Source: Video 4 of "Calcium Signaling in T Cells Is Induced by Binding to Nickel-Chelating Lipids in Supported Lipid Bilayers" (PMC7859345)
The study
The authors drop Jurkat T cells (a human T-cell line, here expressing non-signaling rat CD48 and HLA-DQ8-glia-α1) onto different surfaces, either supported lipid bilayers containing nickel-chelating lipids, with or without protein ligands, or antibody-coated glass. They record calcium in the cells as they land.

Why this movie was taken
It is the comparison surface without a lipid bilayer. The glass was coated with OKT3, an antibody against CD3, which is part of the T-cell receptor complex. Cells are loaded with the calcium dye Fluo4-AM (shown in grey, brighter when calcium rises). It is a single-panel view by epi-fluorescence with a 10x air objective. Recording starts when the cells are added; 150 frames, about 5 s apart, 750 s in total. Scale bar 50 µm.

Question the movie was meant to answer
Does calcium change in cells that land on this surface, in what share of them, and how long after landing?

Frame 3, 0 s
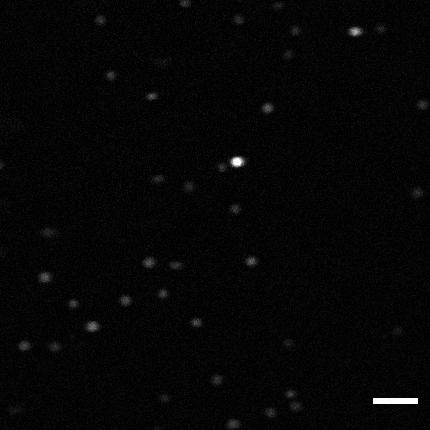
These Jurkat T cells are mostly near resting calcium and are just arriving on glass coated with an antibody against their own antigen receptor. Each cell carries T-cell receptors whose CD3 chains bear signalling motifs. From other work, OKT3 fixed to a surface holds and clusters CD3. Lck then phosphorylates those motifs, ZAP-70 docks, and LAT assembles a complex that activates PLCγ1. The IP3 this makes releases calcium from the endoplasmic reticulum, and the emptied store, sensed by STIM1, opens Orai1 channels so that calcium flows in from outside and sustains the rise. Fluo4 reports the sum of release and entry in the cytosol. The experiment asks how many cells take this path without a bilayer or a presented ligand, and how soon after contact.

About 40 cells are in view, most so dim that they need brightening to be seen, which fits low cytosolic calcium. Several are faint and smeared, so they are probably still sinking or drifting above the focal plane, and their dimness is partly defocus. Two cells are far brighter than the rest. They may have already raised calcium, but heavy dye loading or a leaky membrane would look the same in one frame. Each cell's later change will be more telling than its brightness now.

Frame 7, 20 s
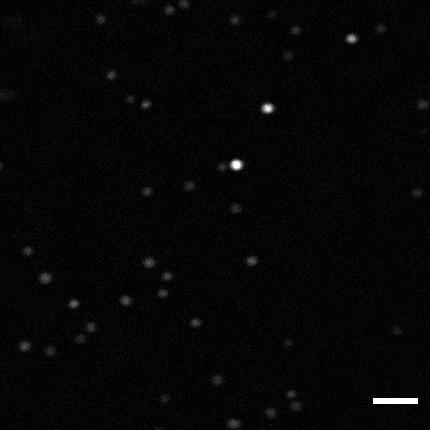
One Jurkat cell has switched to high calcium while nearly all the others remain near rest. This cell, up and to one side of the brightest one, is only slightly raised at 0 s, brightens about threefold by 5 s and stays high to 20 s. It neither moves nor sharpens as it brightens, so the Fluo4 rise is not a focus effect. Such an abrupt onset fits IP3-driven store release, with Orai1 entry probably already helping to hold the level up. It was still drifting about 5 s before 0 s, so it fired within roughly 10 s of settling, a quick response if OKT3 contact caused it.

Other cells are still landing: several drift the same way, slow down and become compact by 15–20 s, without a comparable rise. Touchdown is therefore not usually followed at once by calcium, presumably because receptors must first be engaged and signal. The two initially bright cells are still settling at 0 s, one until about 5 s and the upper one until about 15 s, so their high signal came before firm contact. Prior activation, heavy loading or damage could explain it. One brightish spot near the lower left separates into two dim cells, so its apparent fading is lost overlap, not falling calcium.

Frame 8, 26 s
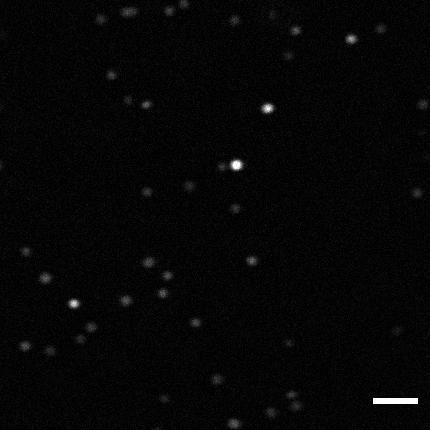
A second Jurkat cell has now clearly switched to high calcium. It sits in the lower-left group and had been dim until about 15 s. Its Fluo4 signal starts to creep up by 20 s and roughly doubles by 26 s, to about three times its resting level, while its position and outline barely change, so settling into focus does not explain the rise. A slow foot followed by a steep climb fits a threshold: upstream signalling probably builds until IP3 is high enough for IP3 receptors to open, and released calcium then helps open more of them. At least three more settled cells show the first small increases at 26 s, probably the same foot.

Most of the second responder's neighbours, some only about 30 µm away, stay near their 20 s levels. The trigger therefore looks private to each cell, as expected if receptors engage the antibody at different times, rather than a stimulus reaching the whole field. The first responder remains high, so its rise has lasted about 20 s. Most cells are still dim, and at least one arrives near the top edge, so the share responding cannot yet be judged.

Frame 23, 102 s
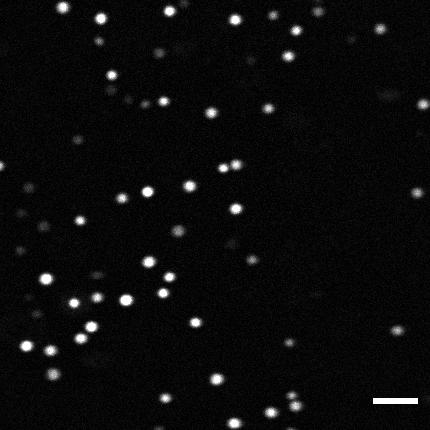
Signalling has now crossed the calcium threshold in most settled Jurkat cells: about 35 of the 41 in place at 26 s, roughly 85%. Many switch between 31 and 66 s and others only by 92–102 s, so recruitment reflects different delays in individual cells. Nearly all of these had settled around 0 s, so their usual wait is about 35–110 s, presumably the time needed to engage enough CD3 and build signalling. One cell only about 15 µm from the persistently bright one stays dim until 92 s and is high by 102 s, arguing against spread between neighbours.

A few newcomers are much quicker. Two on the left settle by about 92 s and are high by 97–102 s, and one near the top fires about 10–15 s after settling. OKT3 can therefore probably trigger release within 5–15 s, but as the exception.

Most responders stay high, fitting sustained Orai1 entry. The first dips near 46 s and recovers by 71 s, and another, high near 41 s, is nearly dim again, perhaps through calcium pumping. The upper cell that arrived bright fades in place to an ordinary resting level by about 70 s; falling calcium or dye leakage could do this. A few settled cells have not responded yet.

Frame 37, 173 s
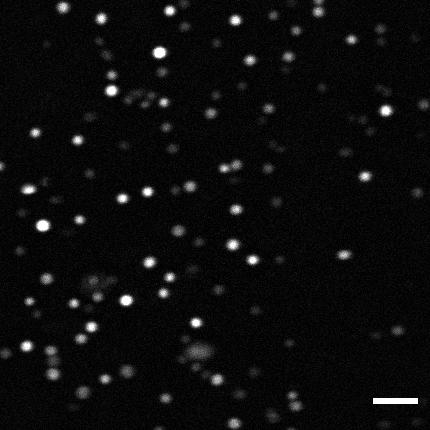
Late Jurkat cells are still crossing the calcium threshold while many early responders come back down. At least seven cells in place but dim at 102 s switch one after another between 112 and 168 s. They had settled about 25–90 s before firing, so the delay varies widely, probably with how quickly each cell engages enough OKT3. Newcomers add shorter waits: one right of centre settles near 120 s and is high by about 148 s.

One of the late responders is the upper cell that landed bright and had faded to rest. It is high again by 122 s, so it had kept its dye and its earlier fading was falling calcium. Calcium raised before contact therefore does not stop a cell from responding afterwards.

Early responders decline to different levels, some nearly to rest, while others hold. Dye bleaching should dim them more evenly, so clearance by calcium pumps and weakening Orai1 entry probably contribute.

At least two cells arrive already bright, visible as broad blurs that sharpen on landing. Their signal was not started by this contact and should not count as a response. Many recent arrivals remain dim, so the fraction high now understates the fraction that eventually responds.

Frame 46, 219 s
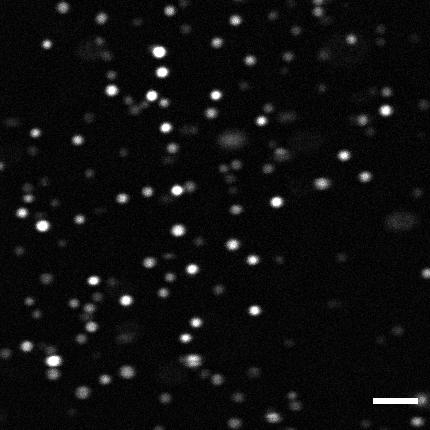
The population is turning over: late Jurkat cells keep crossing the calcium threshold while earlier responders relax, so the number high at once says little about the cumulative share. About 20 cells that sat dim at 173 s have switched, starting by 179 s and continuing to 219 s, each usually within one or two frames. Their waits since landing centre on about 65 s and reach about 120 s. Several that were still dim at 214 s and high at 219 s had settled 60–90 s earlier. A delay of about a minute is therefore usual on this surface, probably the time to gather enough OKT3-bound CD3.

Control stays within single cells: one at lower left turns very bright by 184 s between two touching cells that fired at about 65–90 s and are now relaxing, and another rises beside a neighbour that is falling.

Responders mostly decline gradually to an intermediate or low level, probably as Orai1 inactivates and pumps export calcium. One instead dims within about 15 s, shifting slightly, so dye loss or detachment is possible. More cells land already bright, including one that was a broad blur at 173 s, and these remain uninformative.

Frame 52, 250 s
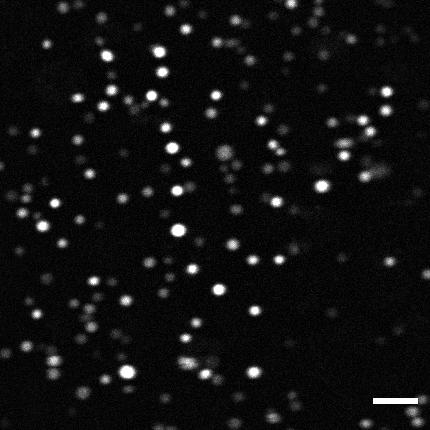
Late Jurkat cells keep crossing the calcium threshold one at a time. More than a dozen that sat dim or intermediate at 219 s switch to high Fluo4 signal without moving: some by 224–230 s, one that held dim through 235 s by 240 s, and three more on the left only at 250 s. Those three had settled about 55–60 s earlier, and others waited from 35 to over 100 s, so the spread in delay persists. In one touching pair, the first cell is high by 230 s and its partner rises only at 245–250 s. That could be coincidence, and weak coupling cannot be excluded, but a 20 s lag fits separate receptor triggering better.

The cell that fired by 184 s between two earlier responders has now clearly fallen, a high phase of roughly a minute, probably ended by pumps outpacing weakening Orai1 entry. Its neighbours, which fired more than a minute before it, keep relaxing and do not fire again.

Several arrivals are bright while still blurred, so contact here did not start their signal. One of them, an unusually wide cell near the centre, settles by about 230 s at an intermediate level and slowly dims. Others settle by 230–240 s and remain dim at 250 s, probably still building upstream signalling.

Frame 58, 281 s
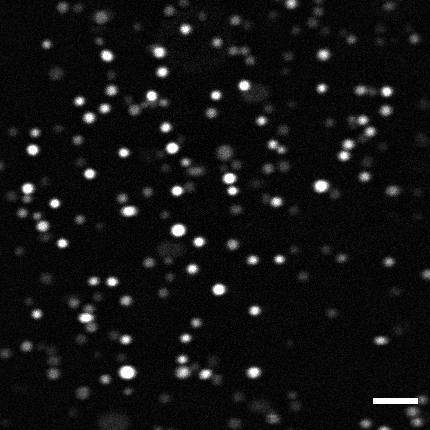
Jurkat cells keep crossing the calcium threshold at a steady pace, so the cumulative share is still growing. More than a dozen cells that sat dim at 250 s switch to high Fluo4 signal without moving: some by 255–260 s, others by 265–270 s, and several only at 276–281 s. The last of these had mostly settled about 75–100 s earlier. The continuing supply of new responders probably reflects staggered landing plus the minute or more needed to build enough signalling through OKT3-bound CD3.

Two cells about 15 µm apart near the centre fire roughly 20 s apart. Two more close by, one bright from the start and one that fired by 102 s, stay low without rising again, which again favours private triggering over spread, though a recent response might also leave them less excitable.

Two landings contrast usefully. One cell is already bright as a drifting blur and sharpens to a bright cell by 281 s, so its signal is uninformative. The other settles by 281 s but remains dim, probably because signalling has not reached threshold.

Meanwhile several earlier bright or intermediate cells fall toward rest, while others hold, so calcium clearance also still differs from cell to cell.

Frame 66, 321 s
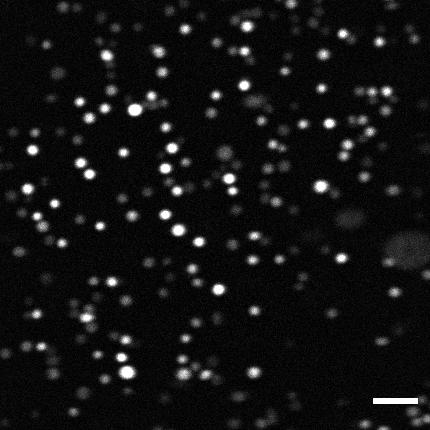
Recruitment of Jurkat cells continues: cells in place and dim or intermediate at 281 s still cross the calcium threshold at scattered times, while earlier responders relax. One above the centre jumps to very high Fluo4 signal by 286 s and holds it to 321 s. Another, near the centre, begins rising at about 306 s and is high by 316 s. A third rises slightly by 316 s and fully by 321 s, about 90 s after it settled, and one on the left fires at 316–321 s after about 60 s in place. Slow receptor triggering therefore still ends in a steep rise, as threshold-like store release would predict.

The 286 s responder sits beside a cell whose calcium is falling and others that stay dim, so control remains private.

One drifting newcomer settles by about 301 s and is still dim at 321 s, as expected when the usual wait is about a minute. A bright cell that shifted slightly at first then declines gradually once still, so calcium clearance is more likely than loss of focus.

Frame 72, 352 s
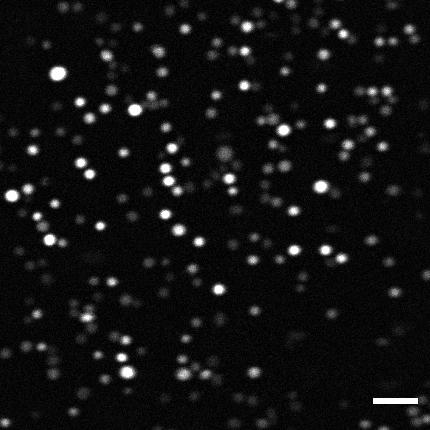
Jurkat cells keep starting calcium signals independently while others are already shutting theirs down. At least eight cells that sat dim at 321 s cross the threshold without travelling. Several reach high Fluo4 signal at 337 s, one near the upper left peaks at 342 s, another right of centre fires at 347 s, and two on the left only at 352 s. Those last two had settled about 60 and 100 s earlier.

The onset is not always a one-frame jump: some cells pass through an intermediate level around 332 s, and one climbs over about 10 s. Store release is probably building regeneratively there, with Orai1 entry following.

One responder fires by 337 s while a cell about 20 µm away falls, so each cell still follows its own signalling and clearance. Another earlier responder, left of centre, declines in place to near rest.

Two drifting blurs settle into cells of intermediate brightness and show no clear further rise by 352 s. Their signal on arrival therefore cannot be credited to OKT3 contact.

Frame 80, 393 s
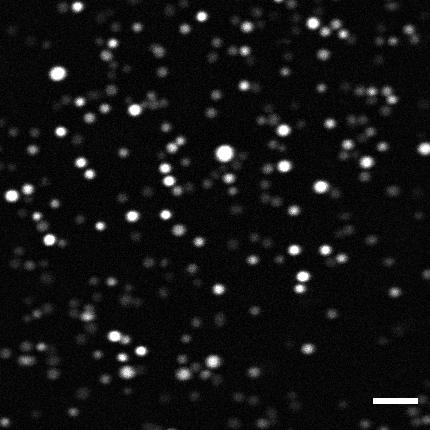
Jurkat cells are still being recruited one by one, even after minutes on OKT3: more than a dozen that sat dim or intermediate at 352 s switch to high Fluo4 signal in place. One right of centre is high by 357 s, several fire by 367 s and others by 372–388 s. One in the lower-left group is high only at 393 s, about 50 s after settling, while the usual wait among this interval's responders is about 100 s.

The most striking responder is the unusually wide cell near the centre. It landed partly bright at about 230 s and has since sat at an intermediate level; it becomes very bright between 357 and 367 s, about 135 s after settling. It keeps its width instead of tightening, so it is probably a large cell crossing the release threshold, not one coming into focus.

In a close pair below centre, one cell fires by 367 s and its partner only at 388–393 s, again probably independently. One newcomer, still a faint drifting smear at 357 s, is compact and bright by 367 s; focus contributes, but release within about 10 s is possible. Many earlier responders meanwhile decline gradually, consistent with continuing calcium clearance.

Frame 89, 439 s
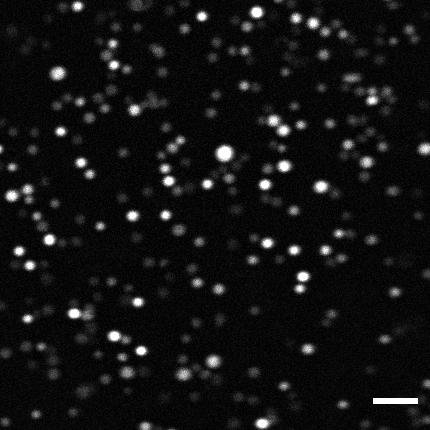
Jurkat cells are still crossing the calcium threshold one by one more than seven minutes in, while earlier responders relax. More than a dozen that sat dim at 393 s reach high Fluo4 signal in place. One just below the large central responder fires by 398 s, several by 408–418 s, and two in the lower left only between 429 and 439 s. Those two had settled about 80 and 125 s earlier, and the usual wait in this interval is about 90 s.

A pair drifting as a faint smear at 393–408 s gives a shorter contact delay. Both are compact by 418 s, and one rises by 439 s, so about 20–30 s after landing, while its touching partner stays dim. Right of centre, neighbours fire by 418 and 423 s beside an already active cell, but another touching neighbour stays dim, so separate triggering still fits better than spread.

The large central cell has stayed high for over 70 s, probably through sustained Orai1 entry, whereas one responder at far upper right falls within about 25 s.

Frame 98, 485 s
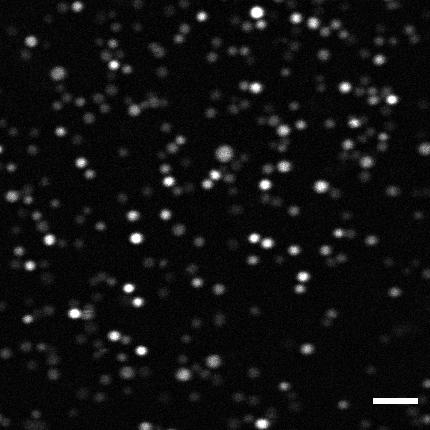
Jurkat cells keep crossing the calcium threshold eight minutes in, while a long, strong response declines. The large cell near the centre, high since about 367 s, holds until roughly 459 s and then falls steadily to 485 s. Its position and width do not change, so this is probably not loss of focus. After about 90 s, pumps likely outpace weakening Orai1 entry. Another responder just above right of centre, high since about 413 s, falls over 10–20 s while its touching neighbour declines far less.

About ten cells dim at 439 s switch on in place: one lower centre by 449 s, two at lower left by 469 s and several at upper right by 480–485 s. Most had settled about 90 s or more before firing. One of the upper-right cells climbs over 10–20 s and is not new: it had peaked near 372 s and was back at rest by about 434 s, so this is a second rise. Spent responses can therefore restart.

A drifting smear at upper right settles by 449–454 s but is no brighter at 485 s, within the usual waiting time. A fainter pair has only just landed, still dim.

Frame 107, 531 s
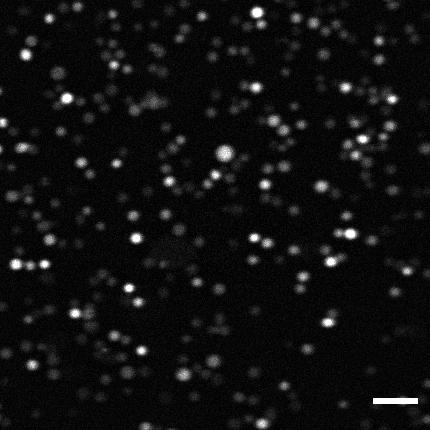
The large Jurkat cell near the centre starts a second calcium rise, so its decline was a pause rather than the end of its response. It dims further in place through about 515 s, then is bright again at 531 s with its width unchanged. It is not alone: the responder just above right of centre, which had fallen by 469–495 s, is high again by 510 s. Probably OKT3-bound receptors were still making IP3, so partly refilled stores could release again and Orai1 could reopen. Anti-CD3 makes Jurkat cells oscillate through combined store release and, mainly, store-operated entry (PMC10641176).

First-time recruitment also continues: more than ten cells dim at 485 s fire in place, including one at upper left by 500 s and two right of centre by 510 s. Their usual wait since landing is about 95 s. At left, two cells fire by 510 s on either side of one that is falling, again favouring private triggering.

At the left edge a bright ring-like blur drifts past at 515–520 s. The cell it crosses had sat dim there for more than two minutes and fires by 531 s, so this is a true response rather than a bright arrival. Many other responders keep declining.

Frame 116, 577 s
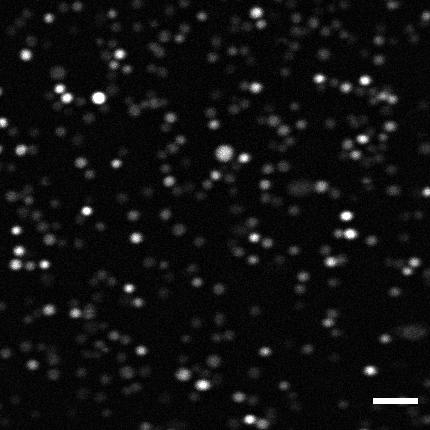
The large central Jurkat cell completes its second calcium rise: it climbs further, stays at its highest from about 536 to 556 s, then falls in place through 577 s. This high phase lasts about 25 s, against about 90 s for the first. Repeated release and clearance are therefore likely, with less calcium in the store or weaker Orai1 entry perhaps limiting the second round. A cell at the left edge, which first peaked around 440–450 s and had returned to rest by about 510 s, also rises again by 556–571 s, so repeated responses are not confined to the large cell.

First-time recruitment continues: more than ten cells fire in place. The cell touching the large one's right side is high by 541 s, about two and a half minutes after settling, and stays high as the large one falls, so their calcium is not shared. At upper left, one cell stays dim through 551 s and is very bright at 561 s, about 150 s after settling. Another nearby fires at 571–577 s, about 100 s after settling.

Above centre, a newcomer drifting at 541–551 s is compact by 561 s but only intermediate, with no clear further rise by 577 s, so it cannot be credited to OKT3. Several earlier responders at upper and lower right relax.

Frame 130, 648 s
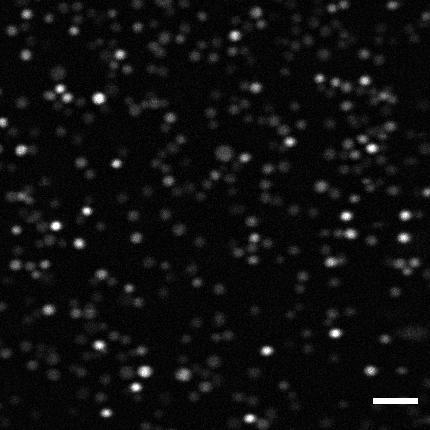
First-time calcium signalling continues more than ten minutes in, while the large central Jurkat cell quietens: its second rise decays smoothly, reaches its earlier between-rise level by about 630 s and is lower still at 648 s, with no third rise. Its release cycle has probably run down through weaker receptor signalling, a less filled store or reduced Orai1 entry; a longer pause remains possible. Another cell, near the top, does restart: it responded around 360–410 s, had been at rest for about two and a half minutes and rises again by 617 s.

More than a dozen cells switch on for the first time, one at lower left by 587 s, two more there by 602 s, and two at far right by 622 and 638 s. Another at left stays dim through 638 s and is high at 648 s, about 100 s after settling, which is usual for this interval. Near the lower-left cell that fires by 602 s, one neighbour stays dim and another fires only at 648 s, again fitting private triggering.

Duration varies too: a left-hand newcomer is high at 622 s, as it finishes settling, and has fallen by 638 s, whereas nearby responders hold for over 45 s. Its signal may have begun before contact, so brief store release without sustained entry is only one explanation.

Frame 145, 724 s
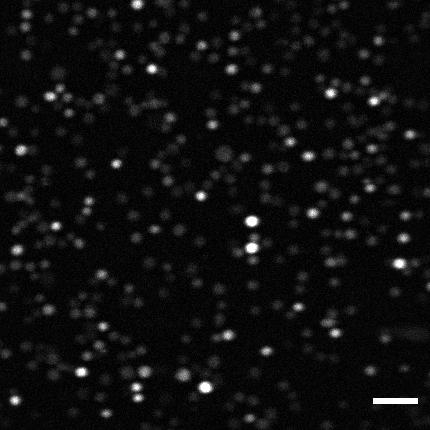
Jurkat cells keep crossing the calcium threshold twelve minutes in, and the large central cell stays quiet. It fades smoothly to below its level before the second rise and shows no third, which makes run-down of its release cycle more likely than a pause. The left-edge cell that has already fired twice, by contrast, rises a third time by 679 s, about two minutes after its second rise, a slow repeating release-and-refill pattern.

Below centre, one cell goes from intermediate to the strongest Fluo4 signal in view by 663 s, and a dim cell about 30 µm away fires by 704 s. The cell between them only declines. It had responded minutes earlier and may be less excitable, so its silence argues less strongly against spread than a 40 s lag between the two.

One newcomer right of centre is absent at 684 s, dim at 699 s and high by 714 s, so it fired within about 15–20 s of landing. Two lower-left cells dim at 714 s and high by 724–730 s had settled more than two and a half minutes earlier. Quick and slow triggering thus coexist, probably reflecting how readily each cell's receptors engage OKT3.

Meanwhile one upper-left responder falls sharply from about 650 s, and most others decline gradually.

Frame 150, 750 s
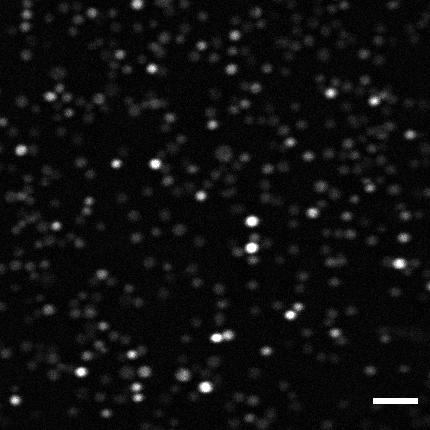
Single Jurkat cells still cross the calcium threshold as the recording ends. One left of the large quiet cell is high by 730 s, one below centre by 735 s, and another farther right plus one at lower left by 740 s. All were in place and dim or intermediate at 724 s, and all stay high to 750 s. Two of them fire beside already active, declining neighbours, so private triggering still fits best. The left-edge cell on its third rise loses nearly all its signal within about 5 s near 740 s, dropping below its own resting level; calcium pumping could not do that, so it probably lysed, lost dye or detached.

A newcomer lands near 740 s and shows no clear rise by 750 s, too soon to judge.

Overall, calcium rises in most cells that land dim: about 85% of those in place at 26 s by 102 s, and roughly four fifths of those landing in the first nine and a half minutes by the end. The usual wait after landing is about 80 s; roughly one in eight responders fires within 30 s and a few wait several minutes. Slow, asynchronous decline leaves about one cell in ten high at the end. OKT3 engagement is the likely trigger, though this movie alone lacks an uncoated control.

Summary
Jurkat cells settle onto OKT3-coated glass and raise calcium one at a time, each after its own delay, usually a minute or more. From other work, immobilised OKT3 clusters CD3, Lck and ZAP-70 signal through LAT to PLCγ1, IP3 releases stored calcium, and Orai1 entry sustains it. Fluo4 reports only the summed calcium, so the upstream steps are inferred.

At 0 s about 40 cells are present, mostly dim. One switches on by 5 s and a second at 26 s. By 102 s about 85% of the cells in place at 26 s have fired. Cells keep landing to the end, and new responders appear throughout, usually rising within one or two frames. Most then decline over one to three minutes (half the rise is lost in about 2 min), so by 750 s the crowded field holds only scattered bright cells, about one in ten. This probably reflects calcium pumping and weakening Orai1 entry: cells that never respond dim little overall, so bleaching contributes little. Several cells respond more than once, including a large central cell that rises from about 357 s and again from about 526 s.

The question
Yes. About 85% of cells in place at 26 s fire by 102 s. Of roughly 300 cells that land dim in the first nine and a half minutes and can be followed for at least 150 s, about four fifths fire before the end, and about three quarters within 150 s of landing. The wait from landing to onset is typically about 80 s (middle half about 55–100 s). Only about one responder in eight fires within 30 s, and a few wait several minutes. In other work, 88% of Jurkat cells showed a sustained rise within 200 s on anti-CD3 glass, against 5.5% on anti-CD71 glass (PMC3893272).

The movie answers most of this. Shares and delays carry uncertainty because some cells land already bright, touching cells are hard to follow, landing is known only to about 5 s, and the last arrivals have little time. It cannot alone show that OKT3 is the cause, and the surface is matched only by file number. The study's bilayer movies help: measured the same way, about 6–16% of cells on ligand-free nickel bilayers and 2% on one BSA-blocked bilayer fire within 150 s of landing. Those surfaces also differ in other ways, so they are not an uncoated-glass control.

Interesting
1. Neighbours fire independently. Pairs within about 20 µm fire within 10 s of each other no more often than chance predicts from their landing times (about 5% against 4%), and touching cells often fire tens of seconds apart (439 s; 663 and 704 s). This suggests private receptor triggering. I am fairly sure, though weak coupling remains possible. Test: repeat with and without apyrase or gap-junction blockers.

2. Most cells return toward rest while still sitting on OKT3, and later arrivals respond more slowly: about three quarters of the cells landing at about 30–165 s fire within 90 s, but only about a third of those landing after about 450 s. Receptor downregulation, Orai1 inactivation or stronger pumping could explain the decline; crowding, dye loss or cells ageing in the chamber could explain the slowing. I am fairly sure that the decline is mostly calcium, less sure about the slowing. Test: use ratiometric Fura-2, add ionomycin at the end to check dye, image surface CD3 and ZAP-70 alongside calcium, and add fresh cells late.

3. Some cells respond repeatedly. The unusually wide central cell lands partly bright, waits about 135 s, stays high about 90 s, then rises again more briefly. At least four ordinary cells also rise again in place, and one at the left edge fires at about 430, 560 and 680 s. Jurkat cells oscillate on anti-CD3 through store release plus store-operated entry (PMC10641176). I am confident of the repeats, but unsure of the cause and of why the wide cell is large (polyploid or a tight doublet). Test: image for longer at higher magnification with a DNA stain, and block Orai1 between rises.

